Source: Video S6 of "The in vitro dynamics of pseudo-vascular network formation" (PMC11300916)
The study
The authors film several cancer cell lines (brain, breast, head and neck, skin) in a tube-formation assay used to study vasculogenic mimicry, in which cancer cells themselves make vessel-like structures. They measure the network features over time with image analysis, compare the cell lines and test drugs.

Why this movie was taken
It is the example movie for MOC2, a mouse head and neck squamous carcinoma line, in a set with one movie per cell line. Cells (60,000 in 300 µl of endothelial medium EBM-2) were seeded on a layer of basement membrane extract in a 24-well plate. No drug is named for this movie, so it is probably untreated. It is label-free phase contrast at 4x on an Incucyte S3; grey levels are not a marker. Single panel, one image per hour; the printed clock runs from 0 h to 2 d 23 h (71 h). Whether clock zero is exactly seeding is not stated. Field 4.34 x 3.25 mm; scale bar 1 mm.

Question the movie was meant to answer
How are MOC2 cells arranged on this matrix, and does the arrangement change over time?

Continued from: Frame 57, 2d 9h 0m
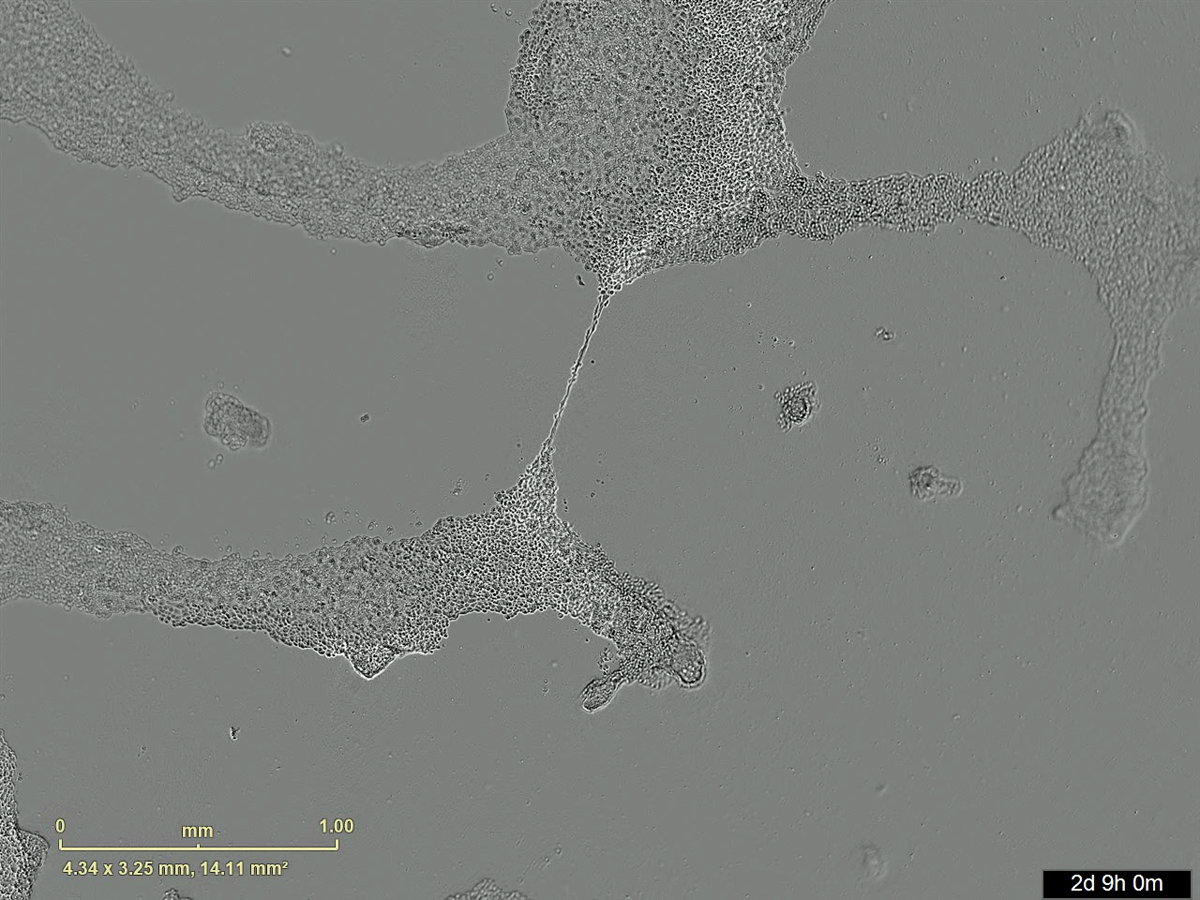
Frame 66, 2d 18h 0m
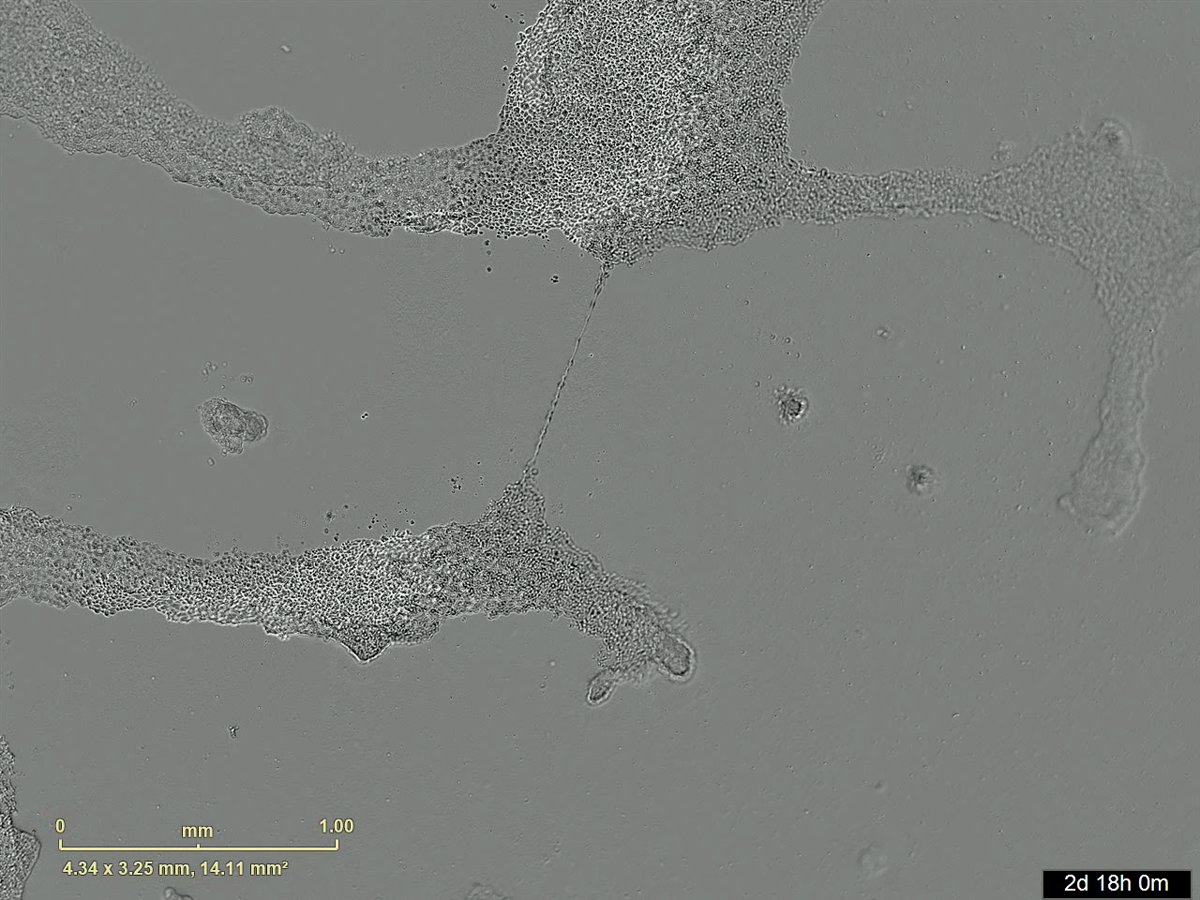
The MOC2 network is still pulling back into its main masses, while the single-file strand between them lengthens without breaking. It grew fairly steadily from about 0.55 to 0.75 mm over nine hours, as both its upper root and the lower cone drew back toward their junctions. Cohesion and contraction probably gather cells into both junctions, leaving the remaining cells to span a longer gap.

Narrow cell bodies now appear spaced along the strand with very thin links between them. This favours stretching of the cells already there over recruitment from the cones, although shifting focus exaggerates the beading. The straight line fits a taut strand held by a few cell-cell contacts.

The right arm also kept narrowing, from about 0.2 to 0.15 mm near its middle, and its lower edge became straighter and sharper, as expected for a cord pulled between two anchored ends. The lower right arm and its hooked tail shortened slightly but remain joined. One small island pulled in its side projection and became round, consistent with the same cohesive rounding. No new bridges formed, so compaction now outweighs link-making.

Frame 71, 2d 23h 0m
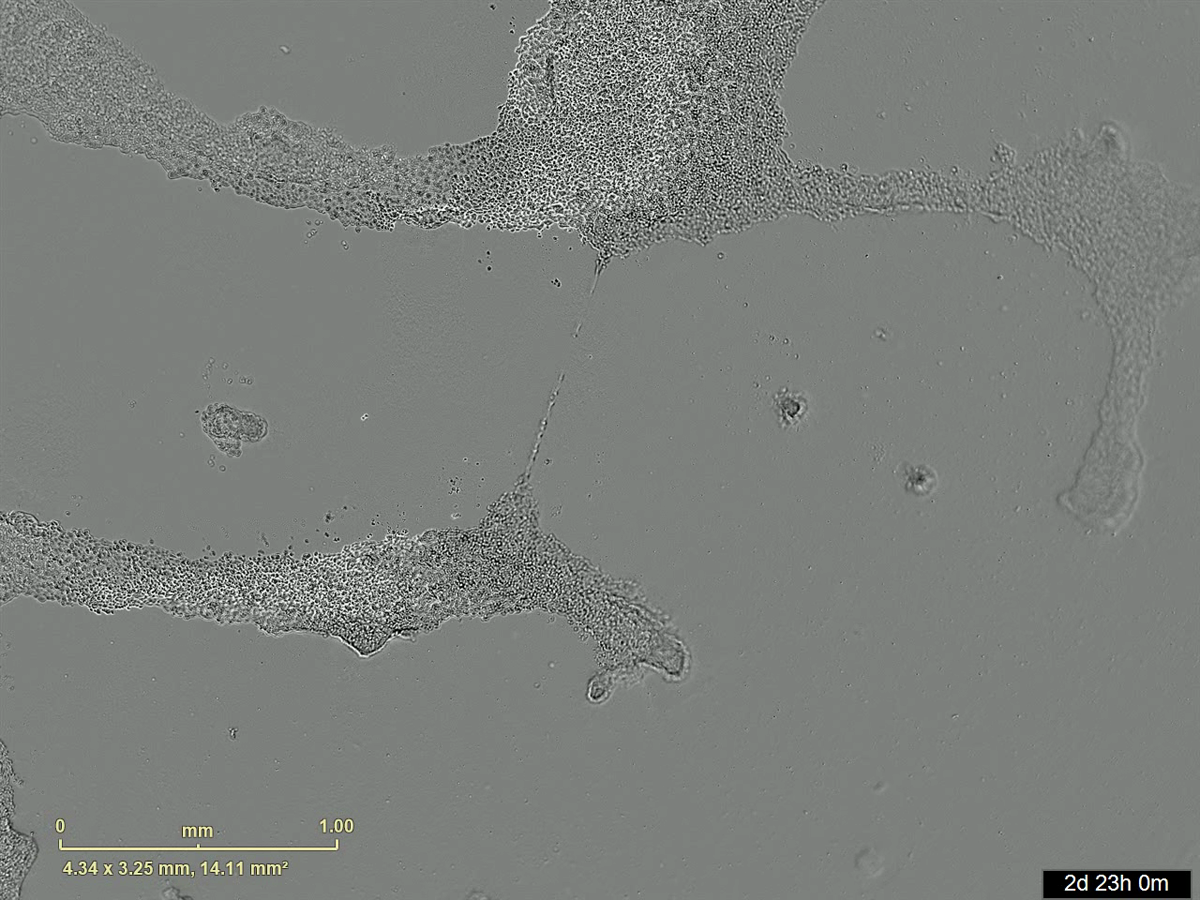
MOC2 cells in the last strand are now spread so far apart that it may be breaking. From about 68 h its upper half thinned to a few cell bodies joined by very fine processes, still traceable end to end at 69 h. At 70 to 71 h, gaps of roughly 0.1 and 0.13 mm separated a short upper root, one isolated cell body and a lower file still joined to its cone. The span grew only slightly, to a little over 0.8 mm, so cells have mainly become unevenly distributed along it, probably by slipping apart or moving toward the two ends.

Rupture is not proven. The gaps appear together with a change of focus at 70 h, exactly where only fine processes were left, and the pieces remain in line and have not recoiled. Processes too thin or defocused to resolve may still link them; grip on the matrix could also hold broken pieces in place.

The main branches barely changed in these five hours, and the lower right arm with its hooked tail only shrank slightly. Over the movie, MOC2 cells thus assembled within hours, then compacted into a few broad cohesive cords and islands. The arrangement is dynamic, but the images do not show whether the cords are vessel-like inside.

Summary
MOC2 carcinoma cells behave as motile, cohesive cells on a soft matrix. They probably crawl, adhere to one another and pull through actomyosin, so the network forms and is then reshaped by its own tension. Rounded cells and clumps at 1 h linked into a fine mesh by about 4 h and coarsened into cords, often 100–300 µm wide, by 11 h. A single-file chain tying an island to a cord parted at 11–12 h, and one narrow neck broke at 17–19 h; the ends withdrew. Free spurs then shortened and rounded, the upper mesh shrank from about 0.5 mm at 20 h to 0.06 mm at 50 h and was closed by 54 h, and one island bridged to a nearby arm by 35 h. The last link between the main branches thinned to single file by 57 h, lengthened, and showed gaps at 70–71 h, so it may have broken. The network returned after each blank spell (39–40, 43 and 47 h) and after a strongly blurred frame at 53 h, so those are focus losses. The 0 h web is probably a liquid film on the plastic of this same field, not cells.

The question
The movie answers this clearly for arrangement and change in this field. MOC2 cells go from scattered clumps (1 h) through a transient fine mesh to a few broad, cobblestone-packed cords and islands separated by nearly bare matrix (11 h onward). The arrangement does change: fast assembly in the first 6–11 h, then slow compaction, with link loss at 11–12 and 17–19 h, link gain by 35 h and a thinning strand to 71 h (compare 29, 42 and 71 h). It answers only partly whether the final strand broke. It cannot show lumens, vessel-like function or how typical this well is, and 0, 39, 40, 43, 47 and 53 h should be left out of network measurements.

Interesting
First, the last link stayed continuous for over a day after thinning to a few cells, and lengthened from about 0.4 mm at 48 h to just over 0.8 mm. A few junctions may carry the load while cells drain away. The thinning is clear; tension is likely but unmeasured. Laser cutting would test recoil, cadherin blocking would test adhesion, and blebbistatin would test contractility; in A431 carcinoma cells on Matrigel, blebbistatin slows gap opening (PMC6834294).

Second, an island sent out spiky cells from about 32 h and within some three hours had bridged about 0.3 mm to an arm. Cells may sense gel strain or a secreted cue, or meet by chance; directed sensing is a guess. Bead tracking in the gel, and repeated islands at set distances, would separate these.

Third, the cell-covered area stayed near a third of the field from about 14 to 41 h, then fell by roughly a fifth by 71 h, and two islands shrank to compact knots with small bodies nearby. Cells may pile up, divide little or die; I cannot tell which. Confocal depth imaging with nuclear, EdU and caspase labels would decide.

